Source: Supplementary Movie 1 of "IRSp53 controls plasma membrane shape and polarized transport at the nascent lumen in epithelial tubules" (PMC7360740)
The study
The authors ask what IRSp53, a protein that senses membrane curvature and binds actin regulators, does when epithelial cells build a hollow cyst with one central lumen. They use MDCK (dog kidney) and Caco-2 cells in 3D culture, plus zebrafish and mice.

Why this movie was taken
It is part of the basic description of where IRSp53 is during the early phases of cyst development. MDCK cells expressing GFP-IRSp53 (green) and RFP-PODXL (red; podocalyxin, a standard marker of the apical, lumen-facing membrane) were seeded as single cells on Matrigel. No knockout or drug is described for this movie. Four panels: bright field (top left), red and green merged (top right), RFP-PODXL alone (bottom left), GFP-IRSp53 alone (bottom right). Spinning-disk confocal; filming began 6 h after seeding, one image every 5 min for 15 h. No clock is printed. A scale bar appears, but its length is not given in the text available. White arrowheads were added by the authors.

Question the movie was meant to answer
Where are IRSp53 and podocalyxin in the cells as a cyst starts to form, and how do their positions compare over time?

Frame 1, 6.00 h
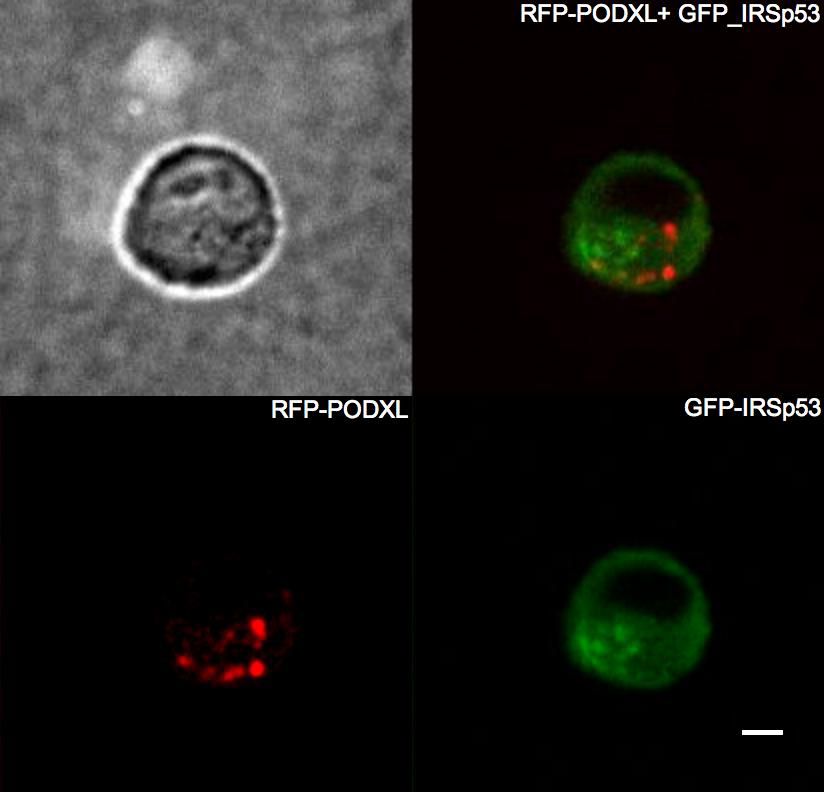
A lone MDCK kidney epithelial cell on Matrigel is the starting point for a cyst: by dividing, such a cell can build a hollow ball with one central lumen. It has no neighbour yet, so there is no cell-cell contact at which to place an apical surface. In earlier MDCK work, podocalyxin starts at the matrix-facing surface; around the first division it is internalised and carried in Rab11/Rab8 vesicles to the new contact between the daughters, where the lumen opens. IRSp53 could act in that process, because its I-BAR domain binds curved, phosphoinositide-rich membrane and its other domains bind Cdc42 and actin regulators such as Eps8. The movie tests whether IRSp53 reaches the future apical site, and whether it does so together with podocalyxin.

At 6 h the cell is rounded and undivided. Its large unlabelled region is probably the nucleus, set to one side. Podocalyxin sits in discrete spots, mostly in the cytoplasm on the other side, some along the cell edge; these are probably endosomes, though the edge spots could be surface patches. GFP-IRSp53 fills the cytoplasm, with brighter patches beside the nucleus and no clear enrichment at the brightest podocalyxin spots. The two proteins therefore share a cell but not yet an apical domain.

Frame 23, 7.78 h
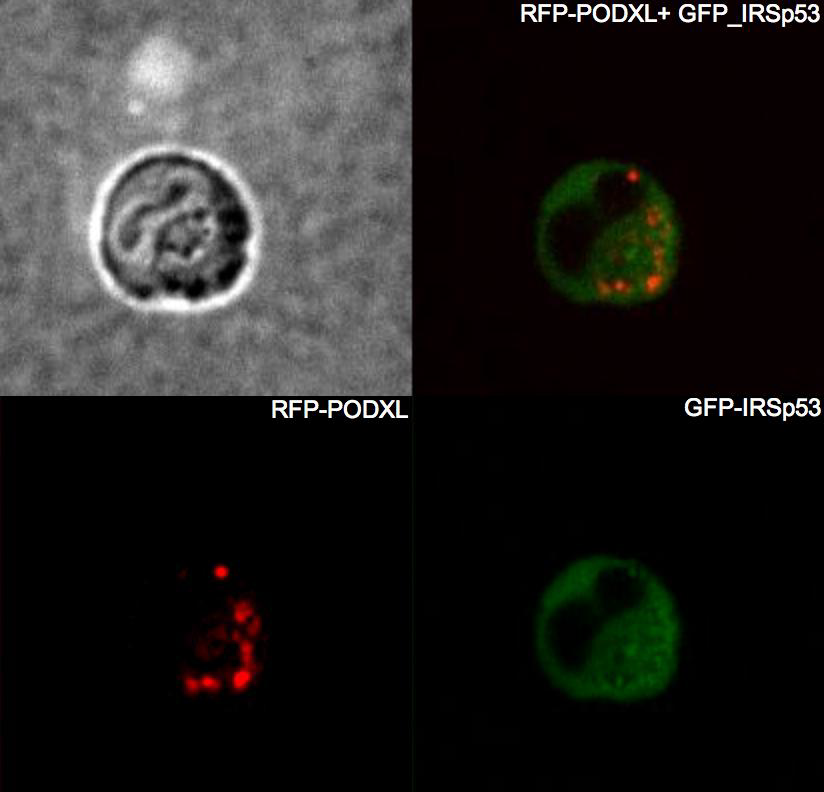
The cell is still single and in interphase, but it is mechanically active. Its outline alternates between round and elongated, probably through actomyosin contraction and changing grip on the matrix. The nuclear region swings back and forth around the periphery, while most podocalyxin stays in the cytoplasm on the opposite side. This axis could come from whole-cell turning or from the nucleus crowding endosomes into the remaining cytoplasm, so it is not yet evidence of apical polarity.

Podocalyxin spots regroup from frame to frame, as expected of mobile endosomes. By 7.78 h many lie near the edge away from the nucleus, though surface delivery cannot be distinguished from vesicles just beneath the membrane. GFP-IRSp53 stays mostly diffuse and its patches beside the nucleus have faded; bleaching or focus may contribute. It does not follow the podocalyxin spots.

IRSp53 is now excluded from two adjoining areas, probably a lobed nucleus cut by the optical plane, although a vacuole or second nucleus is possible. No cleavage furrow is visible.

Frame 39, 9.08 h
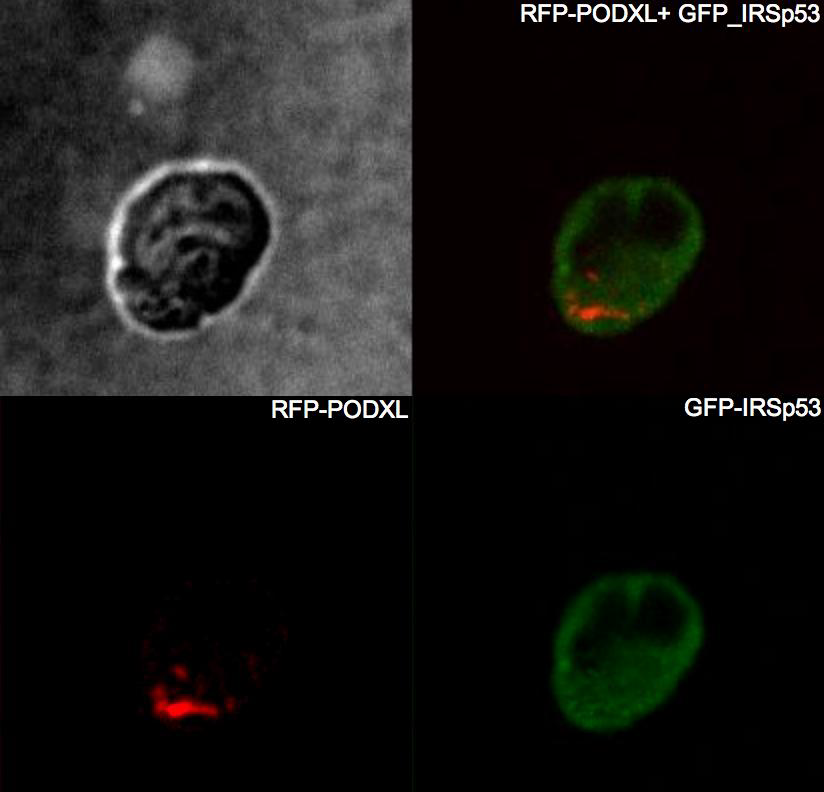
The cell has begun gathering its podocalyxin at one pole, though it is still single and has no neighbour to direct an apical surface. For most of the interval the podocalyxin spots stay scattered in the cytoplasm opposite the swinging nucleus. A few cluster by 8.84 h, and within the next 15 min most of the signal forms a short band as the cell elongates. Vesicles carried along microtubules to a common recycling compartment could gather this fast. The band lies slightly inside the cell outline, favouring clustered endosomes, but notches in the outline nearby mean a folded surface patch is possible. It appears only at the end, so its persistence is untested.

GFP-IRSp53 remains diffuse and is not enriched at the band, so podocalyxin concentrates here without it. The IRSp53-free area alternates between one and two lobes, supporting a single indented nucleus seen at changing angles. With this area still excluding IRSp53, the notches more likely reflect local cortical contraction than cytokinesis.

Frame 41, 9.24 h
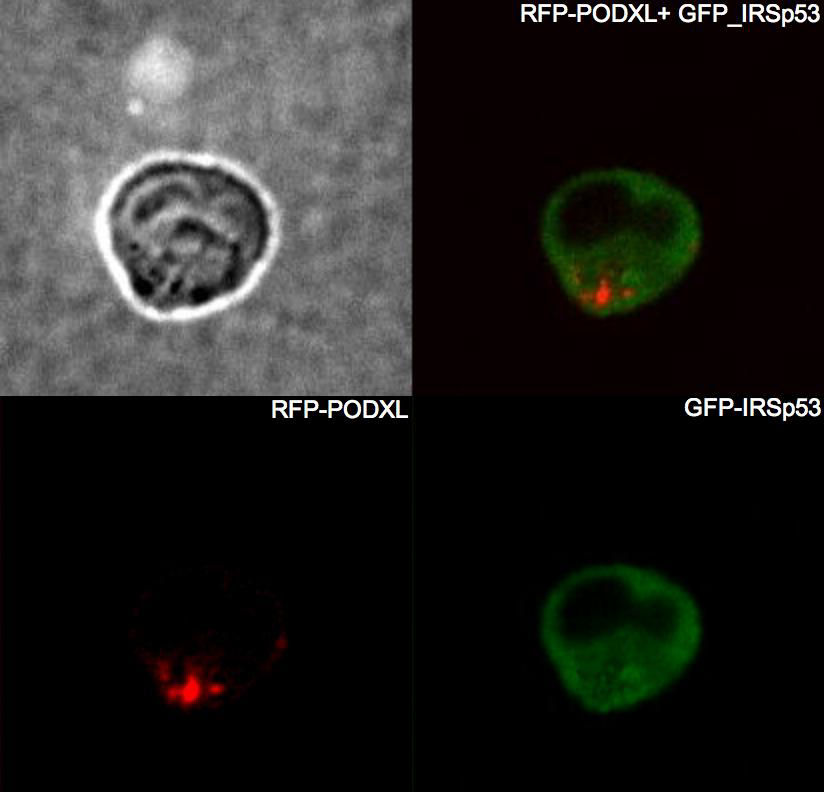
The podocalyxin pool stays at the pole away from the nucleus, but its arrangement is fluid. The band breaks into separate spots within about 5 min, and by 9.24 h much of the signal forms a compact cluster with smaller spots around it. This speed and the cluster's position inside the outline favour mobile endosomes that gather and disperse, probably along microtubules, over a stable apical patch. The band was therefore transient, while the polar bias has outlasted it. Because the notches smoothed out as the band broke up, a brief membrane fold remains possible for that structure. A faint spot at the cell's flank could be at or just under the surface.

Dark granules in bright field crowd the same pole, and GFP-IRSp53 is finely mottled there, as if organelles displace cytosol; some may carry podocalyxin. IRSp53 otherwise remains diffuse, without clear enrichment at the cluster. The smoother outline and persistent IRSp53-free nuclear area fit passing cortical contraction, with no sign of division.

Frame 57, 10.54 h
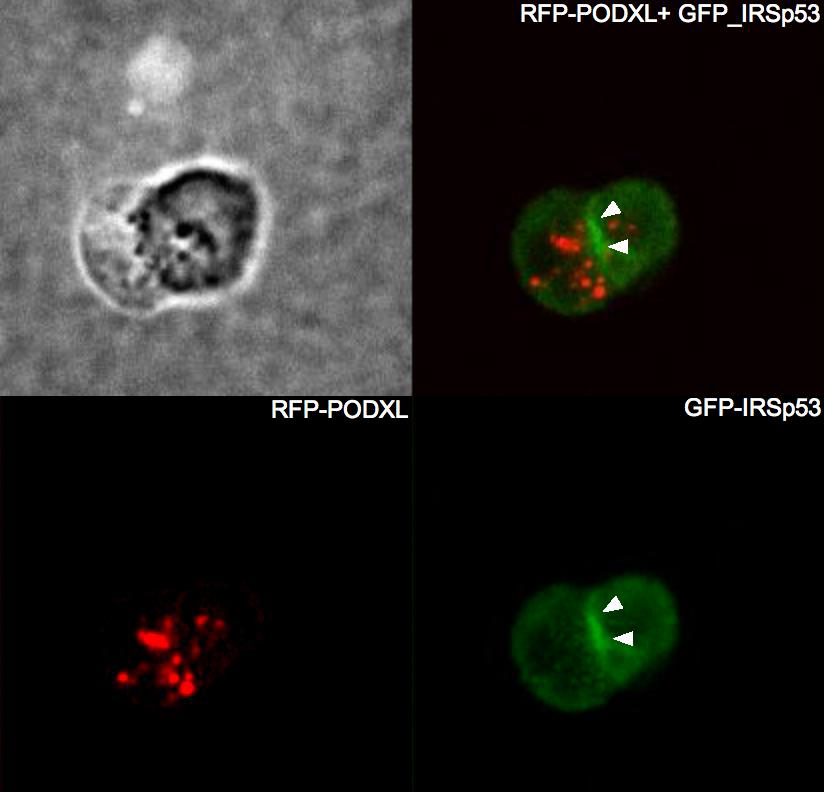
The cell has divided, and IRSp53 is the first of the two proteins to mark the new contact between the daughters. Between 9.73 and 9.81 h the cell rounds up and GFP-IRSp53 fills the formerly excluded area, as expected when the nuclear envelope breaks down; this makes a nucleus much likelier than a vacuole. Podocalyxin spots stay at their pole but now lie in an arc under the cell edge, probably because the spindle excludes endosomes from the cell centre. At 10.22 h, as the cell elongates, IRSp53 brightens along two cortical arcs to about 1.6 times the cell centre, after a nearly even distribution during rounding; the arcs probably flank the ingressing furrow. Two daughters are present by 10.30 h, one with a lobed outline suggesting cortical blebbing.

IRSp53 is raised at the neck between them at 10.30 h and forms a distinct line by 10.54 h (arrowheads). Two apposed membranes could add signal, but the free edges show no comparable enrichment at 10.54 h, so recruitment is likely, perhaps through curved membrane or cortical actin left by the furrow. Podocalyxin remains in spots, mostly in one daughter at this focal plane. Some now lie near the contact, but none form a matching line, so delivery there is not yet shown.

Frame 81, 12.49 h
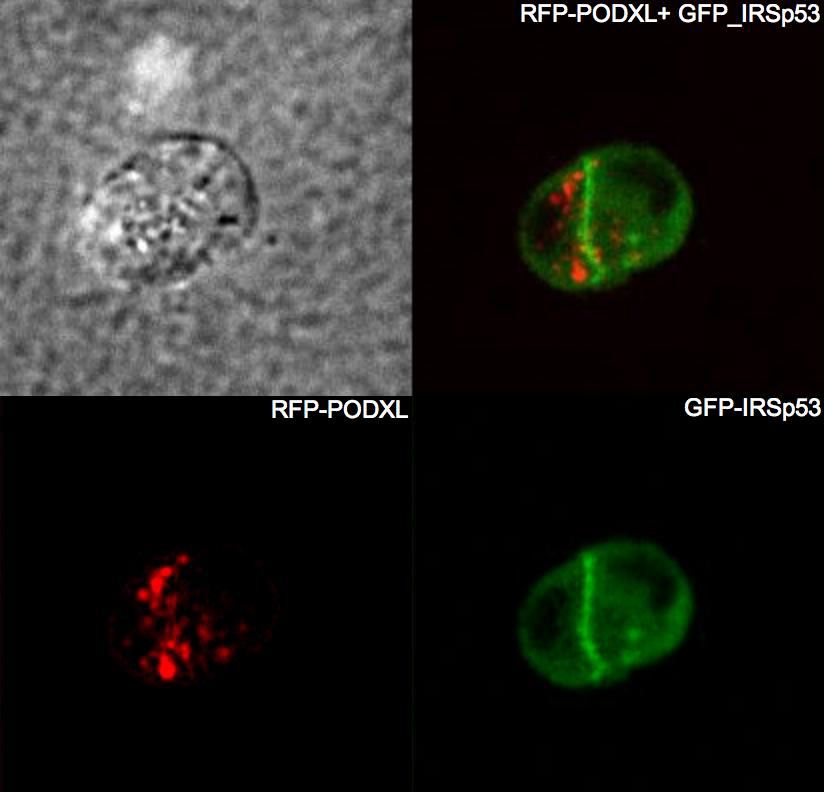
The two daughters are turning their first contact into a continuous lateral junction, and podocalyxin is gathering beside it. The cleft between them smooths out from 10.86 to 11.51 h as they compact into one ovoid pair, probably through cadherin adhesion and cortical tension. IRSp53-free nuclei reappear in both by 10.86 h, supporting the earlier nuclear reading, and later lie on the sides away from the contact.

IRSp53 persists at the contact, at first broad and uneven with a bright patch at one end, then as a thin line across its whole width by 11.68 h. The focal plane shifts abruptly between 11.51 and 11.59 h, so the sharpening and the loss of the patch may be optical, but similar enrichment on both sides of the shift fits stable recruitment along the entire contact, not only at a future lumen site.

Podocalyxin spots form a row beside the contact by 11.51 h, mainly in the smaller daughter with a few in the larger, and gather into bigger clusters by 12.49 h. Most still sit inside the cytoplasm, with slight overlap at one end, suggesting endosomes approaching the contact; fusion is unproven. A faint podocalyxin rim now outlines the free edges, probably surface protein. The IRSp53 line has not split, so no lumen is visible.

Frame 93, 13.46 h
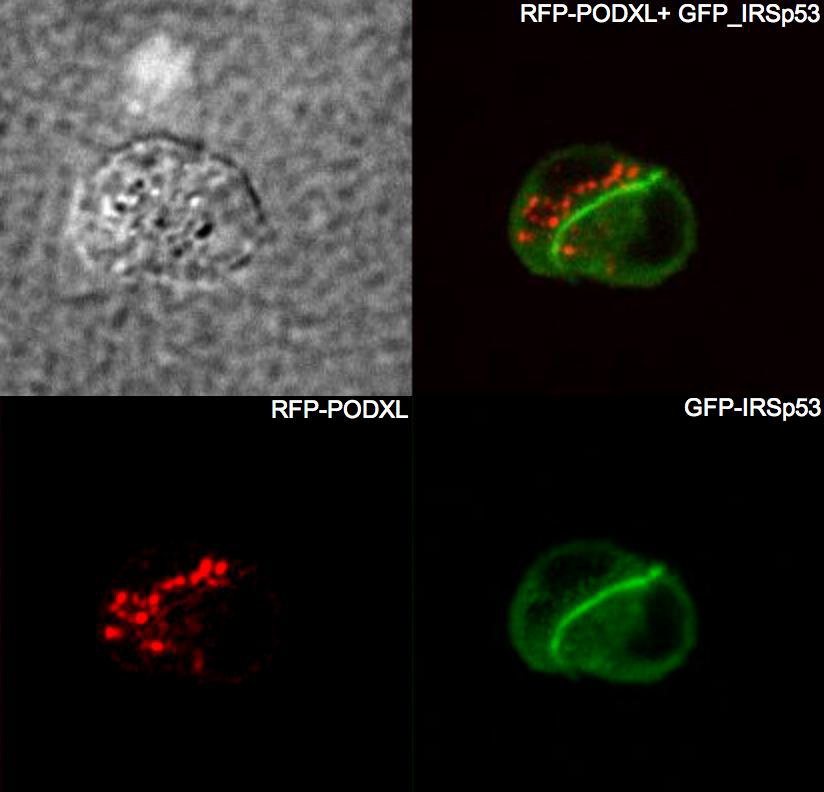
The two daughters are moving as a unit. Their shared contact swings by nearly 60° and bows into the daughter that holds most of the podocalyxin, while both nuclei shift in the same direction. This fits rotation of an adhered pair, with the bow probably reflecting unequal cortical tension or pressure; drift through the focal plane could exaggerate it.

IRSp53 stays along the whole contact throughout and remains much fainter on the free edges, so its recruitment survives this remodelling.

Podocalyxin endosomes at one end of the contact coalesce into a short band by 12.81 h, then spread into a row that parallels the IRSp53 line by 13.30 h. The row turns with the contact, suggesting cytoskeletal tethering, though nuclear crowding could also confine it. A second group moves toward that daughter's free edge, so delivery is not all contact-directed. The row touches the IRSp53 line at that end in some frames (13.05–13.30 h), but along most of its length a narrow gap separates the two and the line stays unsplit: podocalyxin is close by, but neither fusion nor a lumen is evident.

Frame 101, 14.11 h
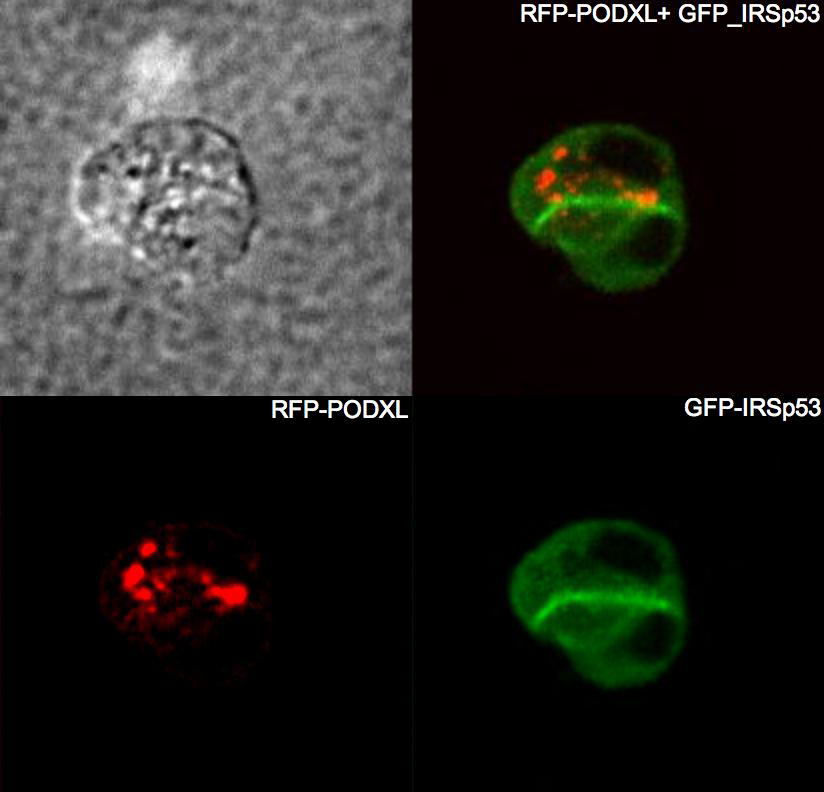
The podocalyxin endosomes in the richer daughter are sorting into two pools, and one now reaches the contact. The row beside the junction persists to 13.70 h, then thins in the middle as clusters gather at either end. One cluster stays in the cytoplasm away from the nucleus; the other condenses from 13.78 h between nucleus and junction, near one end of the contact, where it partly overlaps the IRSp53 line by 13.95 h and is still there at 14.11 h. Microtubule transport into recycling compartments probably drives this, although the nucleus, which shifts toward that end, could also squeeze endosomes there. The overlap suggests docking but does not show fusion, since optical blur could bridge a small gap.

IRSp53 still spans the whole contact as a single unsplit line, so no lumen is resolved. The pair keeps turning: the contact swings about 30° further and ends as an arch bowed into the podocalyxin-rich daughter, while a notch deepens where its other end meets the surface, probably from local cortical tension. A faint podocalyxin rim on the free edges, about threefold brighter than in the single cell, falls off inward where IRSp53 does not, so surface protein is likelier than bleed-through.

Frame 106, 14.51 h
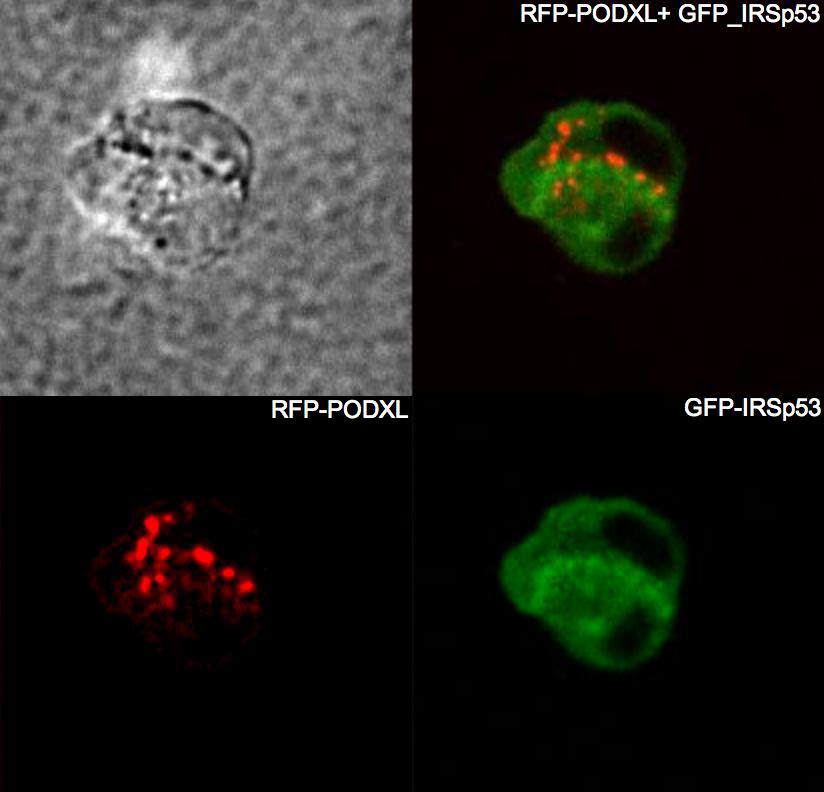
The contact between the daughters is probably tilting out of the optical plane, so the fading IRSp53 line need not mean that the junction has lost the protein. IRSp53 holds a sharp line until 14.19 h. Its middle softens by 14.27 h, and by 14.51 h a broad, mottled zone of raised IRSp53 has replaced it, bounded on one side by the line's former arch. A sloping contact seen partly face-on would look like this, and the turning pair could easily tip it; focus drift may contribute. Release of IRSp53 into the cytoplasm is possible, but explains a bounded zone less well.

The podocalyxin cluster at the contact's end stays compact to 14.27 h, still overlaps IRSp53 there at 14.43 h, and by 14.51 h has loosened into a row of separate spots between the nucleus and the IRSp53 zone. The other pool also rearranges. Podocalyxin therefore dwelt at this end for about half an hour before loosening, which fits docked but mobile endosomes better than a fused apical patch, although the tilt could also break up its image. Dark granules in bright field line up roughly with this row, and may include the same organelles. No lumen is resolved.

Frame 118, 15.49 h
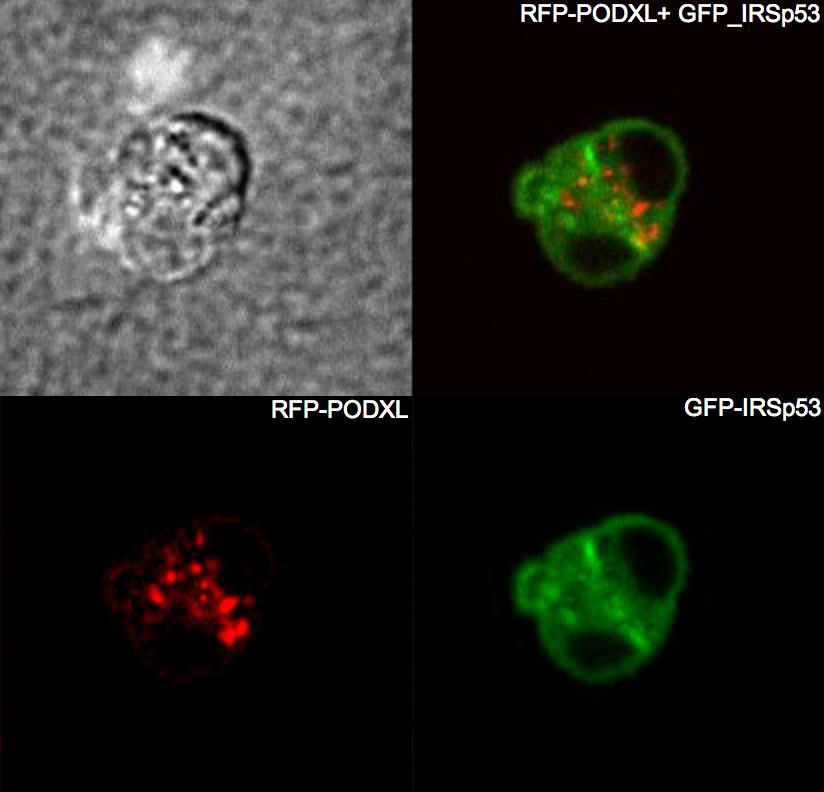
The daughters' contact is coming back into view in IRSp53-rich segments, which supports the earlier reading that it tilted rather than lost the protein. IRSp53 begins to brighten near the surface notch at 14.84 h. From 15.08 to 15.24 h a faint curved band of it runs from the notch past the richer daughter's nucleus, and by 15.49 h one short line runs inward at the notch and another lies at the opposite end, beside the other daughter's nucleus. Cytoplasm-like, mottled signal separates them, so the middle of the junction is probably sloping through the optical plane, although local loss of IRSp53 there is possible.

Podocalyxin endosomes mass near that second end by 14.84 h, mostly scatter by 15.00 h and regroup there by 15.49 h, with slight IRSp53 overlap. This repeated return suggests a favoured transport destination, but fusion remains unproven. Other spots lie between the two segments, in both daughters as before. No lumen is resolved.

A rounded lobe with an IRSp53 rim becomes pinched at its base, probably a bleb-like cortical protrusion; no nucleus is visible inside it.

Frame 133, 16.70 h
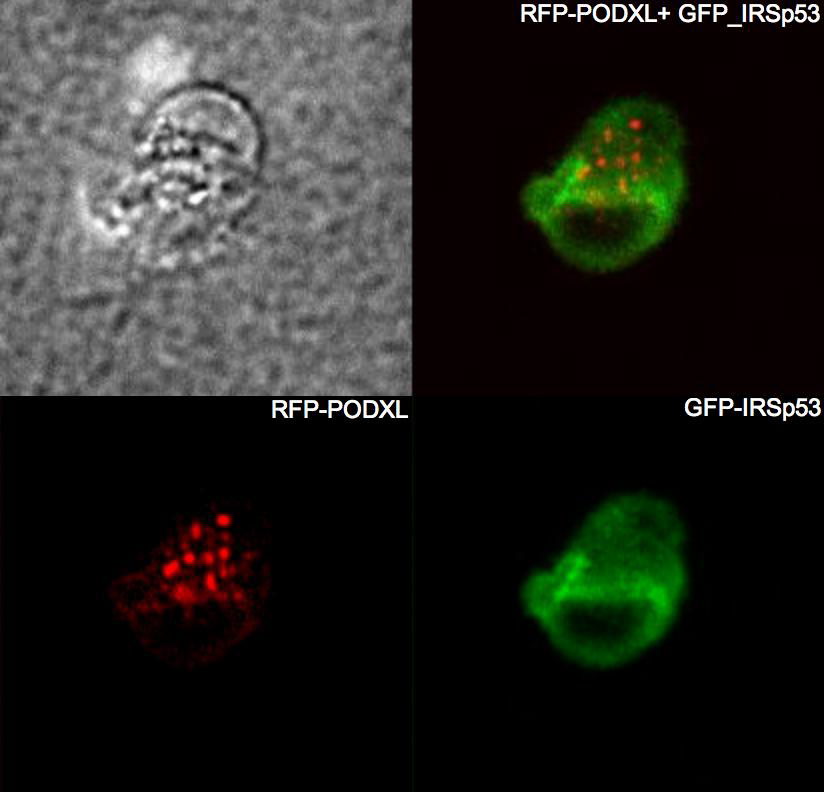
The daughters bring podocalyxin to their IRSp53-marked contact, but do not yet hold it there as an apical patch. By 15.73 h, IRSp53 traces a nearly continuous curved junction again, supporting tilt over local protein loss at 15.49 h. The curve cups the podocalyxin-rich daughter, so the other daughter partly wraps around it and probably owns the bleb-like lobe.

Podocalyxin endosomes align along the contact by 15.89 h, already overlapping IRSp53 over part of it. At 16.30 h they form an almost continuous row against its bent end, with some IRSp53 overlap (arrowheads). This is the closest match so far, consistent with transport to a pre-marked site, but docking cannot be told from fusion. The row loosens into separate spots within 5 min, yet endosomes keep lining the contact at 16.46 h and a few overlap it at 16.62 h, so the site stays occupied while its pattern changes. No lumen is resolved.

By 16.70 h the IRSp53 line is broad and blurred and one nucleus has faded, probably through renewed tilt or focus change. Nuclear envelope breakdown is possible, but podocalyxin is not pushed to the periphery as in the earlier division.

